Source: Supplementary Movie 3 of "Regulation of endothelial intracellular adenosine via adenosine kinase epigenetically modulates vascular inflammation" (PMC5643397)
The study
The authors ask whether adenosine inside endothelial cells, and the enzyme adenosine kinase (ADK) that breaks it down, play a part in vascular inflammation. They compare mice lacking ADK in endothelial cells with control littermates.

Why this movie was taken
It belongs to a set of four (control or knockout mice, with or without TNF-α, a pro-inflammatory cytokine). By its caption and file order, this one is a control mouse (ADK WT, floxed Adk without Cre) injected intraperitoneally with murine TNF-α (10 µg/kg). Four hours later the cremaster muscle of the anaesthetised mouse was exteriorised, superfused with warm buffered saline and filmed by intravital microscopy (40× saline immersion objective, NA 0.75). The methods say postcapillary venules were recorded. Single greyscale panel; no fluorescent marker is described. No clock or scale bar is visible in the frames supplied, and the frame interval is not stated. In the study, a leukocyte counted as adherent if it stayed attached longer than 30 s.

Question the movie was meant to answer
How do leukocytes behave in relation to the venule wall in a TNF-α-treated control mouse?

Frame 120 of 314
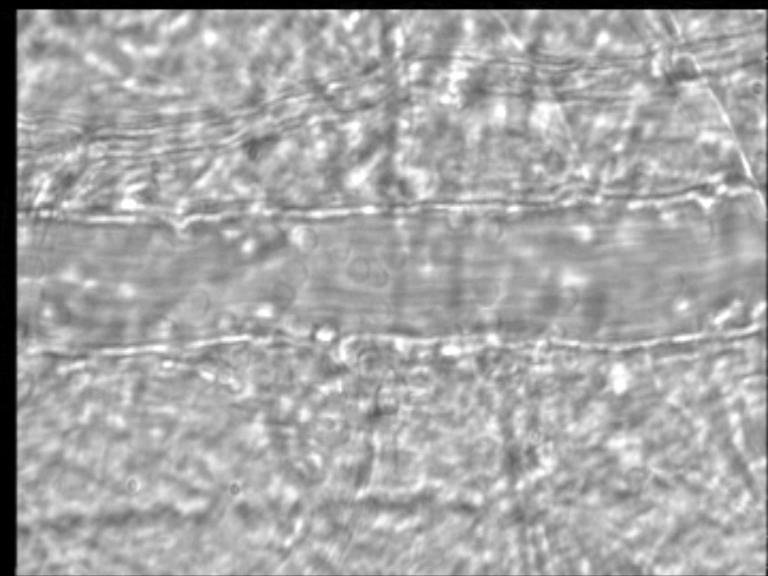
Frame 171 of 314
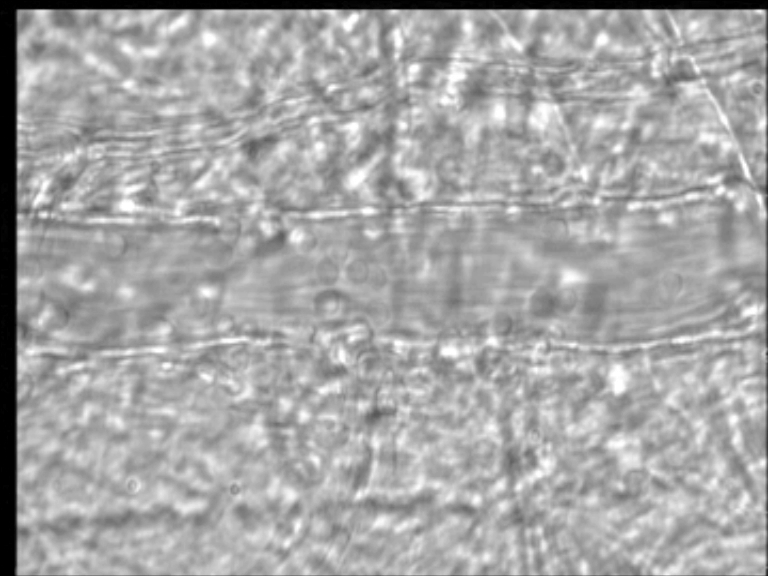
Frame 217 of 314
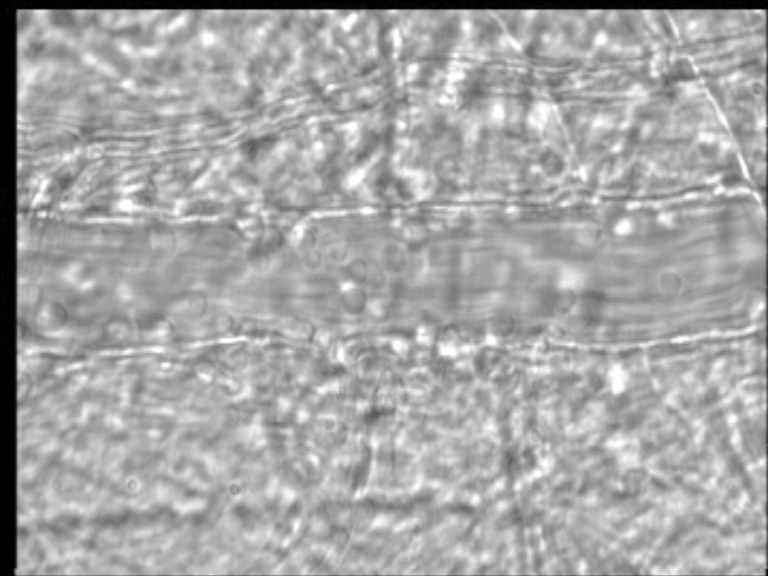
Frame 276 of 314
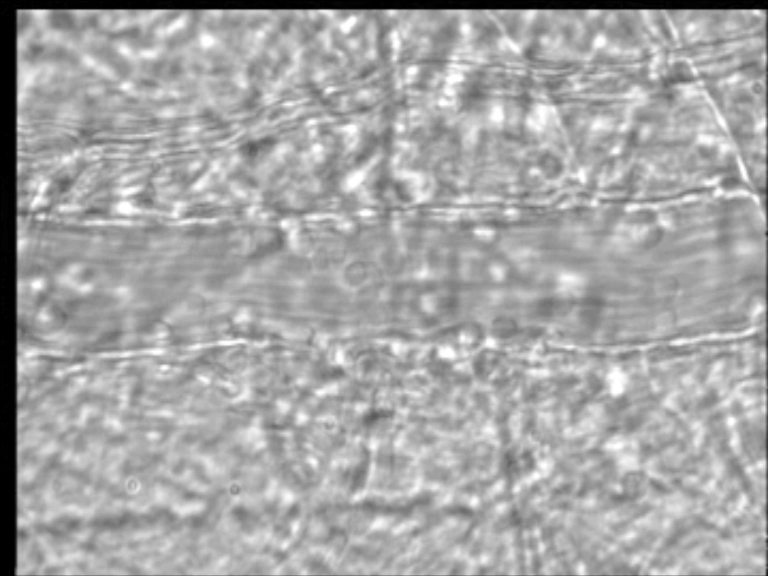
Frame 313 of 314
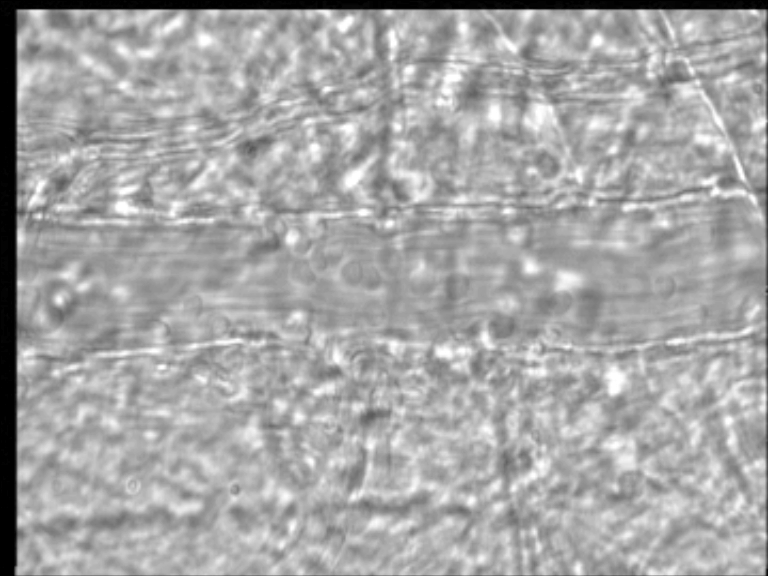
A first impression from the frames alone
One of two neighbouring rollers skips while the other keeps creeping, so the skip is local to that cell. Two bright leukocytes creep past the held rings together from about frame 214 to 268, at nearly the same pace and about one cell diameter apart. Around frames 272-276 one jumps more than three diameters and is caught again at once. Its neighbour advances only about half a diameter over the same interval. A flow surge or tissue jerk should have moved both, so the neighbour acts as an internal control and points to that cell's own bonds, its tethers or the endothelium under it. The earlier shared pace suggests a common brake, either the same patch of wall or crowding by the held cells, which one cell escaped first. Molecules are not visible. Rolling cells are known to alternate between bound and skipping phases.

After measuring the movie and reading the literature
One rolling white cell skips; its neighbour does not
In an inflamed mouse venule one slowly rolling white blood cell slipped about three and a half cell widths downstream and was caught again within about two video frames while the cell beside it kept creeping, which is the ordinary jerky rolling of leukocytes.

What is missing comes first. The cause was not tested: no bond or tether is visible, nothing was blocked, and blood speed could not be measured. The skip is one event in one cell.

The event itself is real. Leukocytes creep along an inflamed venule wall because short-lived bonds and membrane tethers hold them against the flow. Of 314 frames, 261 are unique, and tissue moves no more than 0.3 px around the event once drift is removed. Cell A crept at 1.5 px per real frame, then went from x 416 to 465 to 492 in two intervals and settled by 4, 3 and 2 px steps. That is 77 px, about three and a half diameters. The second smear starts where the first ended, brightness is unchanged, and no other comparable unlinked blob crossed that strip. The fixed patch near the start is separate. A faint second object just ahead of the landing cell leaves about a 7% chance of a swap.

The neighbour, B, moved 6-7 px, a third of a diameter. Elsewhere in this movie, 10 of 18 tracked rollers made steps over 5 px. During those, other rollers hardly changed (median excess -0.07 px, 1 of 281 readings more than 4 px above its own norm). Speeds in 65 pairs were unsynchronised (mean r 0.004, within chance), and the test detected an added common surge of only 1 px. This supports a mainly local cause.

Three measurements speak against strict independence. The typical step at frame 275 was the third highest of 260, and a distant cell stepped 5.5 px then. B had its largest step of the window at 276. And two nearby rollers once burst together. A mild pulse may have helped, but it was seen only after A had left, and it does not explain 77 against 7 px.

The 'common brake' is not supported: A was overtaking B, their steps were uncorrelated, and they were furthest apart just before the jump.

The source paper reports mean rolling velocity, flux and adhesion; its Fig. 3f-i shows stills and averages, and its supplementary legends add nothing on rolling. The nearest paper opened shows tether breaks making rolling mouse neutrophils jump, with several breaks giving a very large jump; a review and a modelling paper list jerky, stop-and-go rolling as standard. Bursts occur in all four movies, including untreated mice, but neighbour independence could be tested only in this one. It is a well-confirmed, ordinary observation.

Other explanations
1. FLOW PULSE helping an already weakly held cell. FOR: frame 275 is among the 3 most shared steps of 260; E and B also stepped forward. AGAINST: A left at 272->273, when the median step was ordinary (0.84 px) and B moved 1.1 px; streak anisotropy shows no surge (|z|<1, but no positive control). As contributor about 25% (overlaps the best explanation); as sole cause about 5%.
2. IDENTITY SWAP (A washed away, newcomer caught). FOR: second faint object in 275-277. AGAINST: A vanishes and the smear starts in the same real frame; contiguous smears; equal brightness; 0 other such transients >=0.10 in the strip in 260 frames. About 7%.
3. COLLISION or contact with B or a fast blood cell. FOR: A drifted sideways 28 px while overtaking B. AGAINST: A-B spacing was widest (42 px) just before release; the faint object is first seen after it, ahead of A. About 10% as trigger.
4. SHARED PATCH or crowding braking A and B together. AGAINST: pace ratio 1.4, r = 0.10; uncrowded rollers also move ~1 px/frame. About 5%; not supported.
5. ARTEFACT. Duplicates shorten rather than create the jump; drift <=0.3 px; fixed patch removed. <2%.

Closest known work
NEAREST: PMC4928115 (passages opened): mouse neutrophils rolling on P-selectin in a side-view chamber; a tether break makes the next step 1.7 times the one after (n = 22), and several breaks within ~0.5 s in one cell gave 'a very large jump'. Same: sudden forward jump of a single roller. Differs: in vitro, tethers visible, no neighbour comparison in the passages read.
PMC8230032 (passages opened): review; neutrophils roll with 'jerky-tumbling motion', and tether breakage gives a sudden transient speed-up in chambers and living mice.
PMC2824748 (passages opened): lists 'jerky stop and go movement' and highly fluctuating velocities as established attributes; simulation.
PMC3102115 (passages opened): in vivo speeds averaged over 1 s; no skip analysis found.
PMC4474963, PMC1839892 (abstract openings only): tethering/rolling models.
LEFT AS NEW: only this one in vivo example with a nearby creeping roller; no new principle. Work on pairs of rolling cells was not found in this index, which does not show that it is absent.

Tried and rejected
Red-cell speed by row-wise cross-correlation: no usable peak beyond the static residue. Streak anisotropy: no surge, no positive control. Vanish/reappear search, downstream vs upstream null: 3/0 here, 1/0 Movie 1, 2/1 Movie 2, 1/0 Movie 4. On inspection, of the three here one is A, one is continuous motion with a ~35 px first step, and one is an 18 px step of a continuously visible cell; the 57 px candidate in Movie 2 is a dim smear between two spots, plausible but unproven. Synchrony in the other movies is uninformative: 1-4 pairs, and injected surges were not reliably recovered. Bursts are 1.8% of steps here and 1.8-4.9% elsewhere, so no condition-specific effect; genotype and TNF comparison not attempted (one movie each).

